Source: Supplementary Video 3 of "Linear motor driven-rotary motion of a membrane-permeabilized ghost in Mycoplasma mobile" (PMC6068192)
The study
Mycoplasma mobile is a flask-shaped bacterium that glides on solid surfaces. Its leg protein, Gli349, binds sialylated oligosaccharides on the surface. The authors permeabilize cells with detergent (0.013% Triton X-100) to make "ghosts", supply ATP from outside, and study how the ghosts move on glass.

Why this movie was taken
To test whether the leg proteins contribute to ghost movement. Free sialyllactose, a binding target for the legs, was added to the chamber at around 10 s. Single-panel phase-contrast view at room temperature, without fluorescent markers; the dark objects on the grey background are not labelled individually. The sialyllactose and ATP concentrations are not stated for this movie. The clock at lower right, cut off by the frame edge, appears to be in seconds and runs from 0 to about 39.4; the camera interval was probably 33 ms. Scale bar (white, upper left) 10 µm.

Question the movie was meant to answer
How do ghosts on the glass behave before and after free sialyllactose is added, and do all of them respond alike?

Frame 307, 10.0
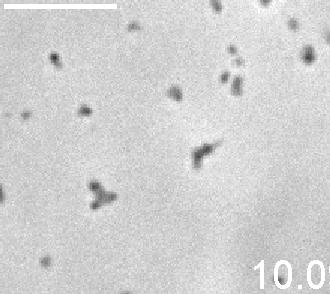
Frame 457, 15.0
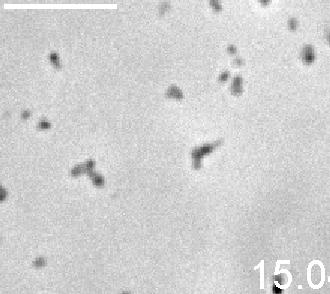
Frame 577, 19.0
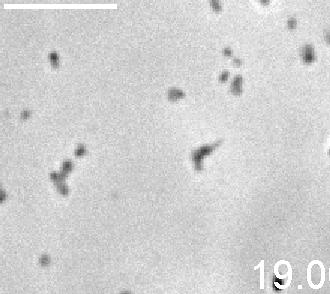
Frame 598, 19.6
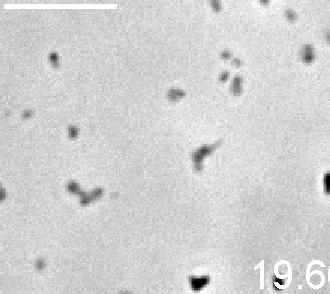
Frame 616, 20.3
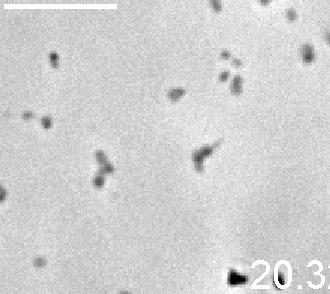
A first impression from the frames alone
Short ghost is joined by its narrow front end, and the junction shifts along the bent ghost before the pair separates. Seen: the short ghost's dark lobe points away from the bent ghost and its paler narrow end makes the contact. That narrow end led when it glided alone at about 5 s. The junction looks near the middle of the bent body in frames 307-411 (Y shape), off-centre at 445 (T), about a quarter from one end at 479-598, and at or near the end at 685 (L). The pair is apart by 719. Inference: the leg-bearing neck of one ghost may have been holding, and slowly walking along, the surface of another, so the partner served as a track until the legs ran off its end or free sugar broke the hold. A passive sticky contact that peels is the main alternative. The notes call the pair 'stuck together' but do not describe a moving junction.

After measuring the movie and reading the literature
Gliding ghost snags on another, then drags it
In one event, a fast-gliding Mycoplasma ghost ran into a nearly stationary one and stalled for about four seconds, then pulled forward so that the contact slipped back along its body in under half a second, and towed the smaller ghost by its narrow end until the two came apart.

What this movie cannot test comes first: the force and the bond. No leg label or mutant is available, so the cause is inferred from motion in one event.

The event is real. Before contact the bent ghost circled at 5.3 um/s, pale end first. The short ghost crept at about 1 um/s, narrow end first. Near frame 299 they met, and the short ghost's narrow end became the contact, as the first reader said.

I fitted both bodies in the decoded frames, leaving out a short third-ghost contact; synthetic pairs returned the junction within 0.02 of body length. The contact began near the bent ghost's leading end, settled about 0.7 of the way from its trailing end, and stayed there for 3.3 s. Between frames 419 and 431, about 0.4 s, it slipped to about 0.1. For the next 9.4 s it lay around 0.2-0.5 with no approach to the end, and was still fitted near 0.4 when the pair parted. By eye the last contact looks nearer the end, so that final position is less certain. The claimed sequence of middle, quarter, end, release is replaced by one slip, a long stable joint and a break.

During the first half of the slip the bent ghost advanced 5.1 pixels along its own axis, while the junction and the short ghost's head moved at most 1.4 and 0.4 pixels on the glass. During the second half it also swung round. The head then came free and trailed its neck, with the bent ghost leading at 4-5 um/s. At the break the joint faded and lengthened while the bent ghost kept its speed. A glider pulling past a snag explains these steps most simply; a leg-driven part within the 0.4 s slip is not excluded.

One measurement counts against a purely local cause. An untouched small glider was also slower during much of the hold and sped up when it ended, although it had begun to slow earlier and slowed much less. The hold also starts at the stated time of sugar addition. Sugar or flow may have contributed, even though gliders here later moved at 5-6 um/s.

None of three other movies shows a similar tow. The source paper does not describe it in its text or Figs 1-4. Mycoplasma pneumoniae pulling a bead until it stalls is known (PMC8498583), so this is a single new instance of a familiar mechanical effect.

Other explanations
1. The short ghost's legs walk along its partner: 0.1. For: contact is by its narrow, leading end, probably the leg-bearing one. Against: s is flat for 3.3 s, jumps as the bent ghost resumes gliding, then does not approach the end for 9.4 s. The slip (about 2 um/s) is faster than the short ghost alone (about 1 um/s). A leg-driven part within the 0.4 s slip is not excluded, because relative motion alone cannot say which ghost pulled.
2. Tilt or focus alone: 0.03. The shape change is clear by eye, the control recovers s within 0.02, and the bent ghost moves past a fixed point.
3. Peeling or swinging without sliding: 0.07. It may fit the second half of the slip; the first half is sliding along the axis. Breakage does fit the final separation.
4. Free sialyllactose or flow: as a contributor to the stall and releases, not excluded. For: the hold starts at the stated addition time (about 10 s) and a neighbour was slower too. Against: the neighbour slowed before contact, the bent ghost later moved at 5.9 um/s (729-801), and a similar glider, identity not certain, at 5.2 um/s (891-965).

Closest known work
Nearest opened: PMC8498583 (passages). M. pneumoniae cells gliding with a bead bound at the back end pull it until they stall (about 20-24 pN). Same: a gliding mycoplasma pulls an attached load and is held by it. Differs: species, and a trapped bead in place of a second ghost.
PMC4937208 (passages): starved M. mobile pulled by a bead, stretching and detaching more easily forward. Same: a loaded, stretched cell coming off glass. Differs: tweezers, no second cell.
PMC6068192 (source, opened): a ghost tethered to glass while legs thrust. Differs: the tether is not another ghost.
PMC12376047 (search opening only): bacteria hitchhiking on gliding Cellulophaga colonies; unrelated motility.
Nakane and Miyata 2012, elongated M. mobile pivoting: known from a reference list, not found by search.
Left as new: one permeabilized ghost stalled by, slipping past and then towing another.

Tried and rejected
Three-arm fits with free lengths failed from a bad start, a third ghost or arm swapping; one run returned nothing. The fixed-length model replaced them. Gradual walking to the end was tested and not found. The short ghost's first track was lost among neighbours and is replaced by a check. A check that only the bent ghost slowed came out partly against me.

